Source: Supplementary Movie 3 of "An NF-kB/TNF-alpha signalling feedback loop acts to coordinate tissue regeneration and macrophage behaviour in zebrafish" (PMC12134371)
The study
The authors cut the tailfin of living, anaesthetised zebrafish larvae, film macrophages responding to the injury, and use drugs and genetic changes to test what NF-kB and TNF-alpha signalling do in this response and in fin regrowth.

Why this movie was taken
It shows an injured tailfin in a larva treated with 2.5 mM BMS-345541, an inhibitor of IKK2 used to block NF-kB signalling. Macrophages are red (fms:gal4; UAS:NfsB-mCherry). Green is the tnfa:egfp reporter, which marks cells expressing the tnfa gene. The paper does not name the green structures other than macrophages. Single panel, with the injury at the bottom. Larvae are given as 3 days old in the results, but 2 days old in the methods. The related figure shows 1 and 4 hours after amputation; the exact time span and frame interval of this movie are not stated. 38 frames; no clock or scale bar is visible in the frames checked.

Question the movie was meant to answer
When NF-kB signalling is inhibited, where and when is the tnfa reporter seen in the injured tailfin, and is it seen in macrophages?

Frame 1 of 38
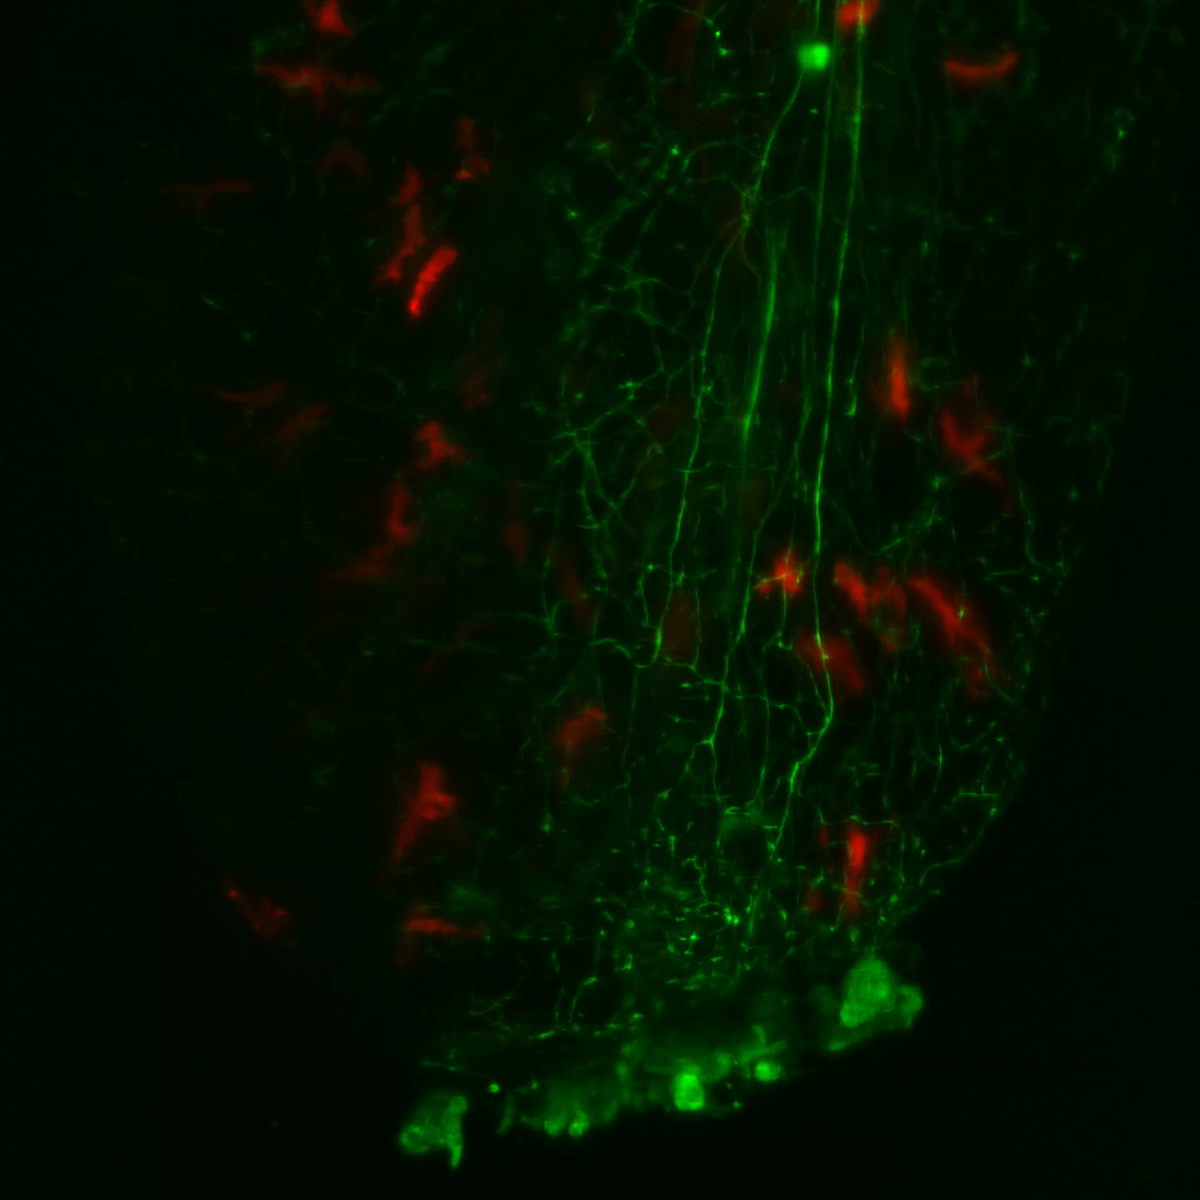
The larval tailfin is a thin fold of two-layered epidermis around a sparse mesenchymal core, patrolled by macrophages and innervated by sensory axons. After amputation, damage signals normally draw macrophages to the stump, and in other zebrafish fin studies some switch on tnfa as they become inflammatory. IKK2 normally marks the inhibitor IκB for destruction, freeing NF-kB to enter the nucleus and drive genes such as tnfa. With BMS-345541 blocking IKK2, the experiment asks which cells still express tnfa and whether macrophages are among them.

At the start, mCherry-labelled macrophages are scattered through the fin, many elongated, with only a few near the cut and no crowd at its edge. None clearly carries the tnfa reporter; where a reporter-positive fibre crosses a macrophage, the two are probably just overlapping in depth. The reporter instead fills long, branching fibres running toward the stump, probably sensory axons by their shape, which break into short, beaded segments near the wound, either fine terminals or injured, fragmenting branches. Rounded clumps along the cut edge are also bright, probably damaged epidermal cells, though dying tissue can autofluoresce. Because GFP takes time to mature and then persists, the fibre signal probably reflects expression begun before injury.

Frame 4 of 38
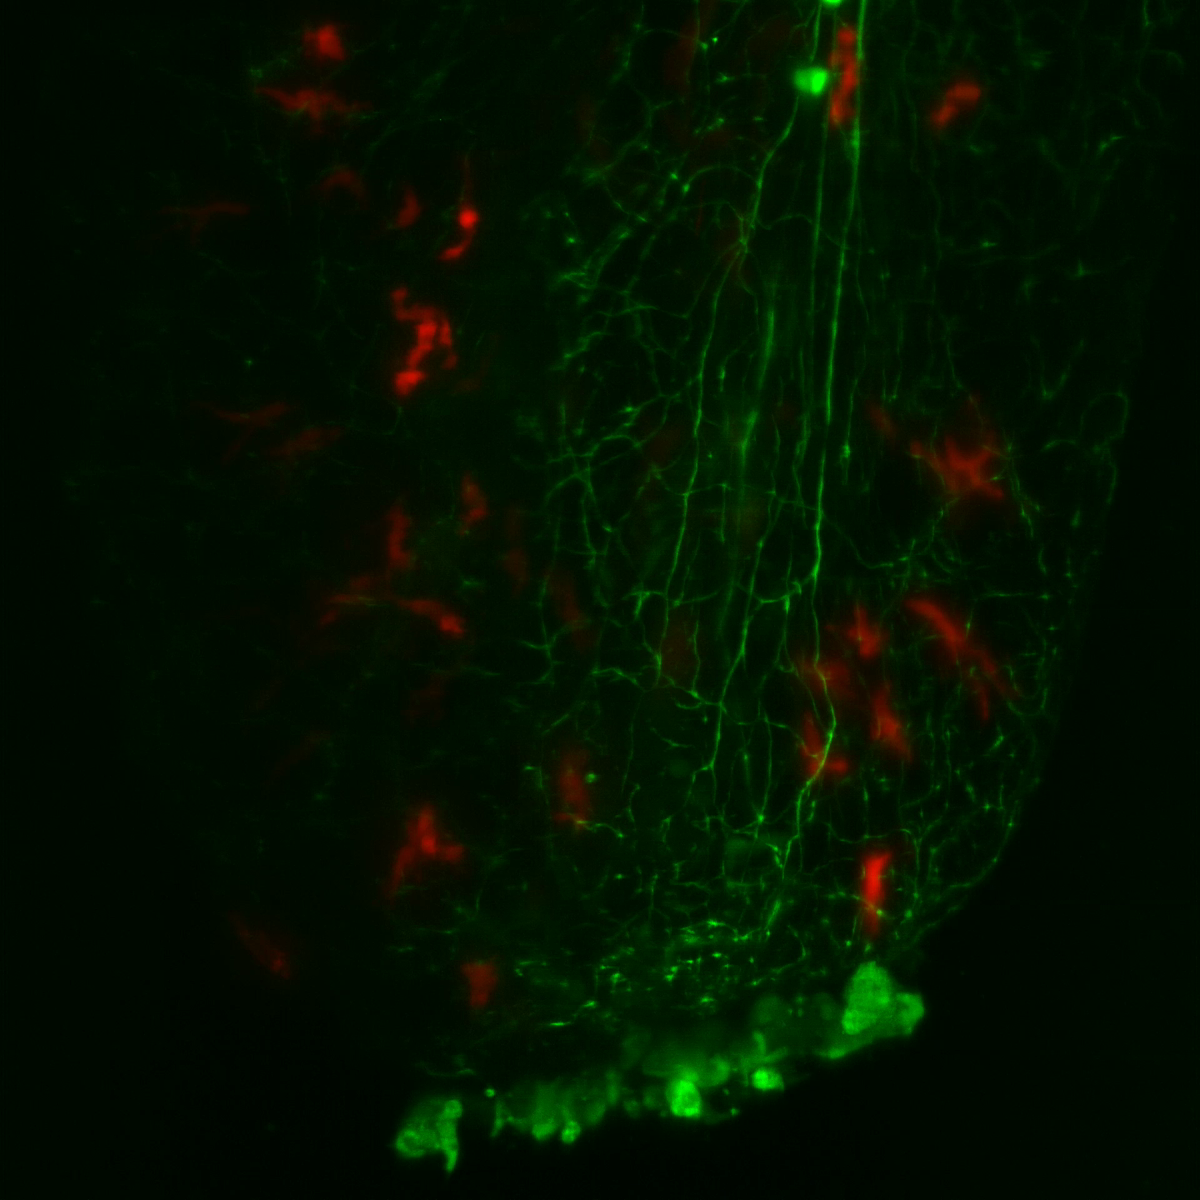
Some macrophages are now crawling toward the wound, so IKK2 inhibition has not abolished their motility, though without an untreated fin we cannot say whether they are slowed. The clearest is a star-shaped macrophage beside a long fibre: it elongates and travels well down the stump, outpacing the tissue around it. Others mostly change shape or move locally, and no crowd forms at the cut. Rapid damage cues such as hydrogen peroxide may be guiding the travellers without new NF-kB-driven transcription.

The macrophages still show no clear tnfa reporter; small bright points beside one could be nerve beads or debris.

The stump itself advances: fibres shift distally, and the beaded zone draws closer to the nearly stationary clumps. Probably the tissue is relaxing after wound contraction or the epidermis is moving to cover the wound, carrying nerve endings along. The cut edge gains about 40% in reporter signal, almost all of it between clumps that hardly brighten. Cells there may be accumulating GFP, but tissue sliding into the gaps could contribute.

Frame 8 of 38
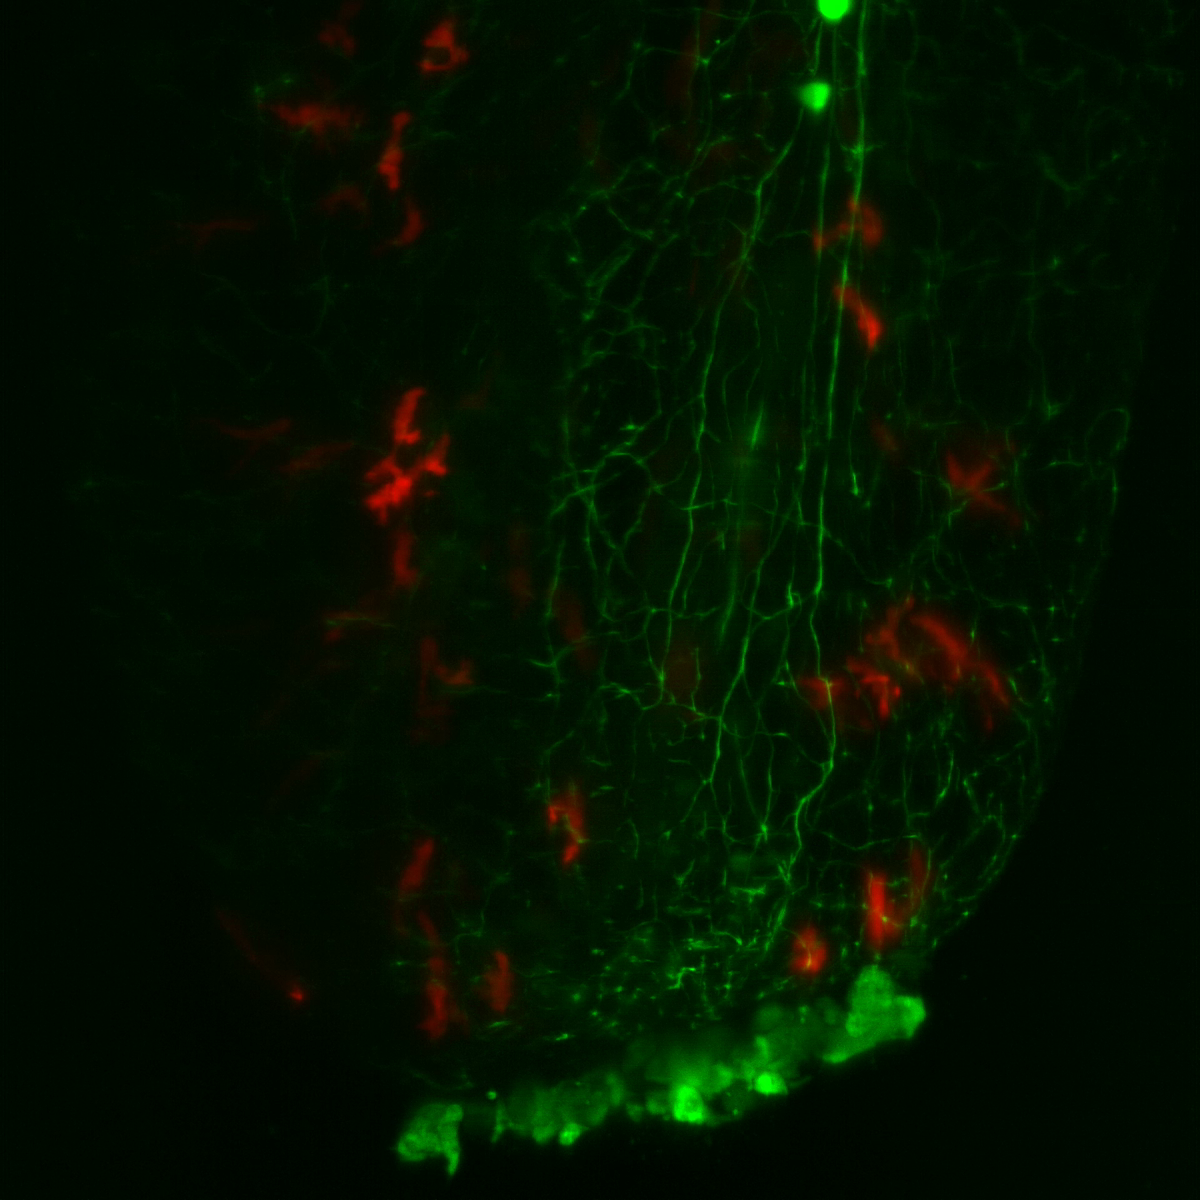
Macrophages are now being recruited to the stump, so IKK2 inhibition leaves directed migration at least partly intact. Two macrophages leave the cluster upstream of the wound. One passes close to the cell already near the cut and settles among the beaded nerve endings, while the other follows along the fin margin. On the opposite side another stretches distally, and a small loose group forms there too. Farther up, one macrophage travels a long way beside the midline fibres, and a branched one keeps advancing, apparently joined by a follower. Others stay put, so the response is uneven. The arrivals stop short of the bright clumps, probably still within living tissue.

The arrivals carry no clear cell-filling tnfa reporter. A small reporter-positive spot within one among the beads could be an overlying nerve fragment, engulfed debris or early expression; a lasting whole-cell glow would favour expression.

The stump's advance slows but continues, the fibres still sliding distally while the cut edge stays nearly fixed. The rim brightens by about another quarter and fills in. With the rim itself still, a focus shift is now less likely than accumulating signal, though whether that is new transcription, maturing GFP or autofluorescence of dying cells is open.

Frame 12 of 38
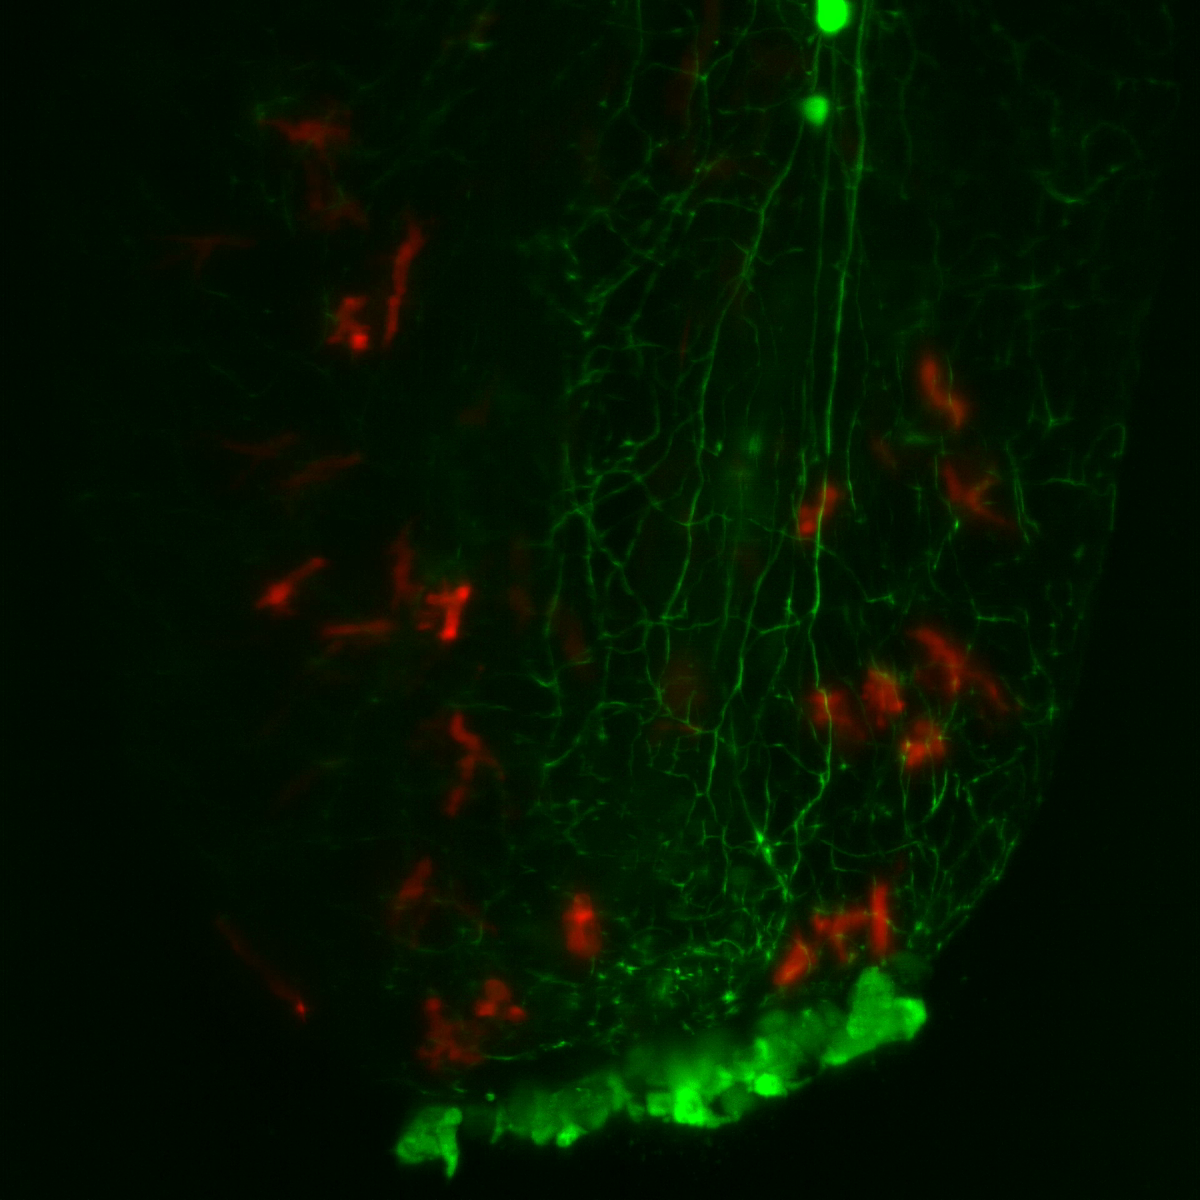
Recruitment now draws on macrophages well up the fin, so with IKK2 inhibited, cells far from the wound still move toward it. A macrophage travels distally beside the midline fibres, with another farther back toward the opposite fin margin. The branched group across the fin breaks up: one member moves distally and inward, while another heads outward, so movement is biased rather than uniform. The macrophage near the beaded endings advances, then shortens into a compact shape. At the stump, another cell or a long protrusion reaches inward beside the earlier arrivals, which hold short of the clumps.

None fills with tnfa reporter. The spot seen earlier has not become a whole-cell glow, favouring overlap or debris over expression, though GFP's delay leaves later activation possible. The cut-edge cells behave differently: their rim brightens by more than a quarter and joins the clumps together, while the fibres dim slightly, so this is a local gain rather than brighter imaging.

Near the wound, tangled fibres straighten and converge on a bright node, while the beaded zone narrows toward the cut. Upstream tissue still sliding against the fixed rim, or axon remodelling, could explain this; macrophage clearance of fragments is not shown.

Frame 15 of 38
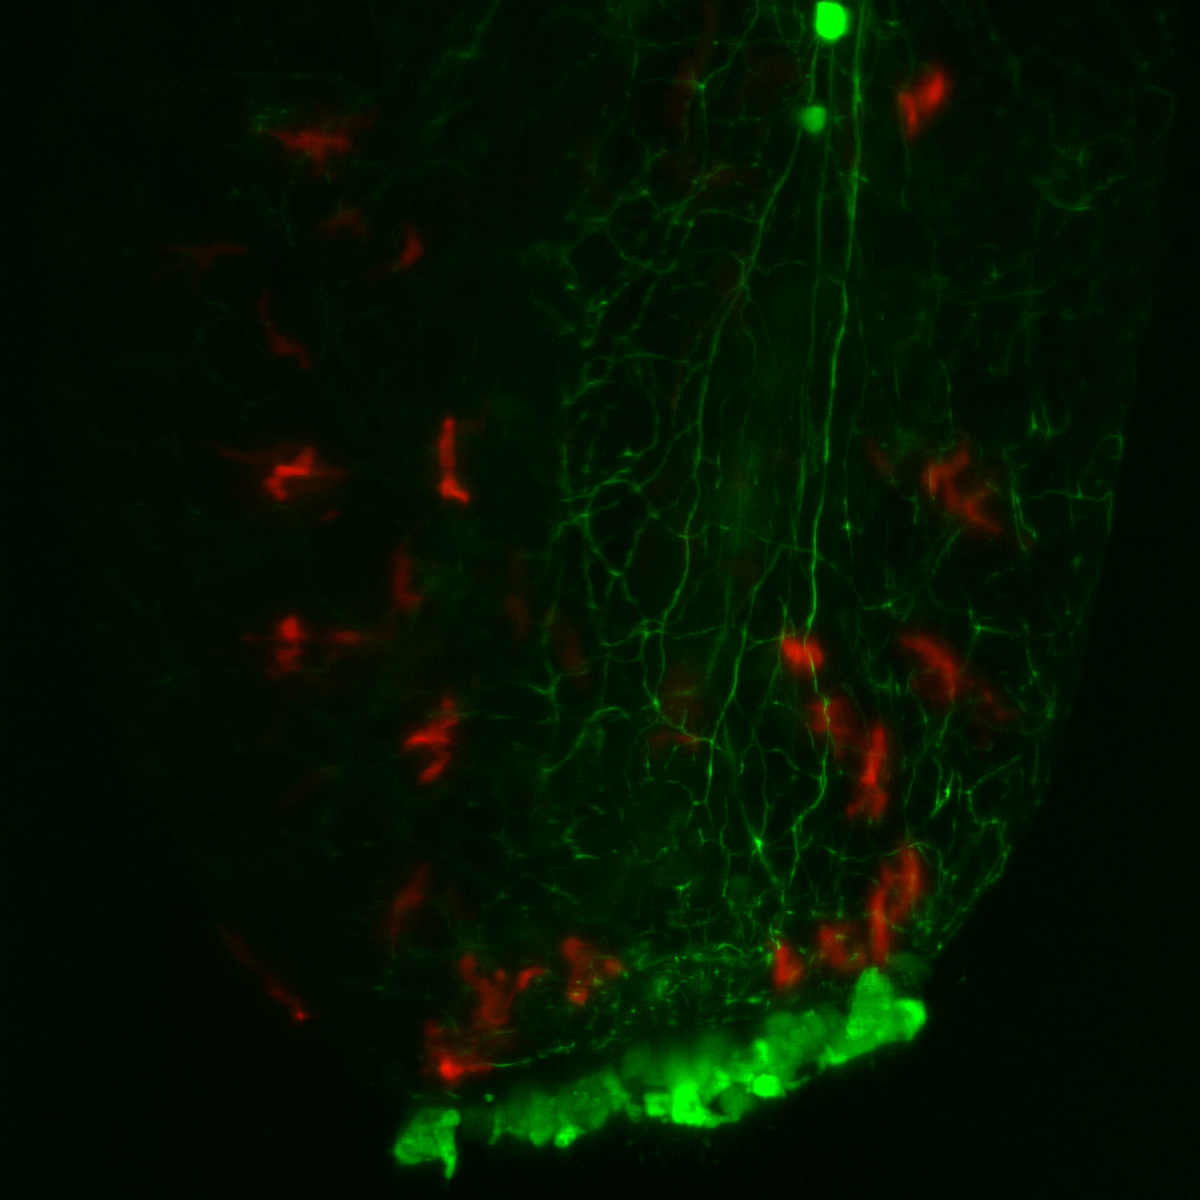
Recruitment has become a relay: as macrophages reach the stump, others advance behind them, so an attractive cue probably still acts well up the fin despite IKK2 inhibition. One macrophage elongates, leaves the cluster upstream of the wound and joins the wound-side group, while a neighbour stretches and follows. The midline traveller keeps moving distally. Across the fin, a long macrophage apparently joins the loose wound group, and cells farther back move into the region it left. Clumps stay put and main fibres shift only slightly, so this is crawling through the tissue rather than tissue drift.

One arrival now presses close to the cut edge. The macrophage among the beaded endings spreads, with several reporter-positive specks over its body. Separate specks fit overlying or engulfed nerve fragments better than tnfa expression, which should fill the cytoplasm, but uptake is not shown. No arrival has a clear cell-wide reporter glow, although the rim beside them keeps brightening. This cannot yet be credited to the inhibitor: in the study's untreated fin, macrophages at the cut also lack obvious reporter for about the first 40 minutes of filming.

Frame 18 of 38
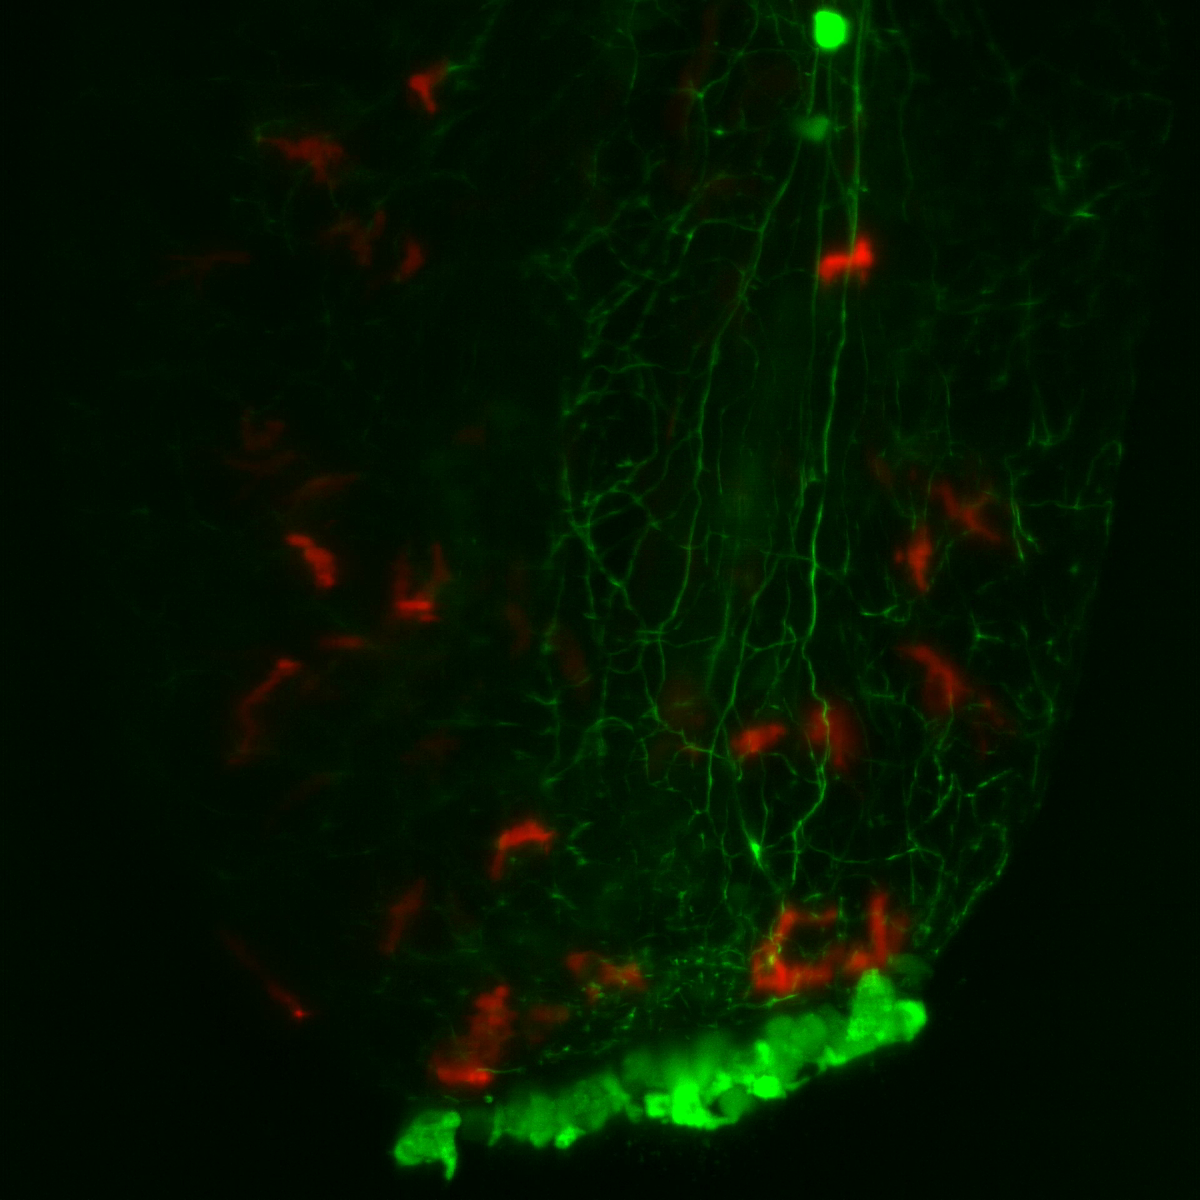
Macrophages are still feeding the stump under IKK2 inhibition, and those already there are now interacting closely. The elongated macrophage upstream of the wound crawls into the group beside the clumps, which then spreads into a ring of connected-looking processes around an unlabelled gap. Several cells may be touching, or one may be wrapping around something unlabelled; the frames cannot separate these.

Guidance is not uniform. The midline traveller meets a stationary neighbour, then turns sideways instead of continuing to the cut, as if searching locally. Across the fin, the branched macrophage moves distally and inward, cells behind it follow, and a new macrophage from farther up reaches the midline fibres.

The turning cell helps with the reporter question: a bright line lay across it while it sat on a fibre, but the fibre stayed behind when it left. That signal was overlap, not macrophage tnfa expression. Specks and strands over the wound-side cells probably have a similar origin, though uptake remains possible. The cut-edge cells, in contrast, brighten by roughly another tenth and now form a continuous rim, so the reporter signal rises at the wound surface but not visibly in the macrophages behind it.

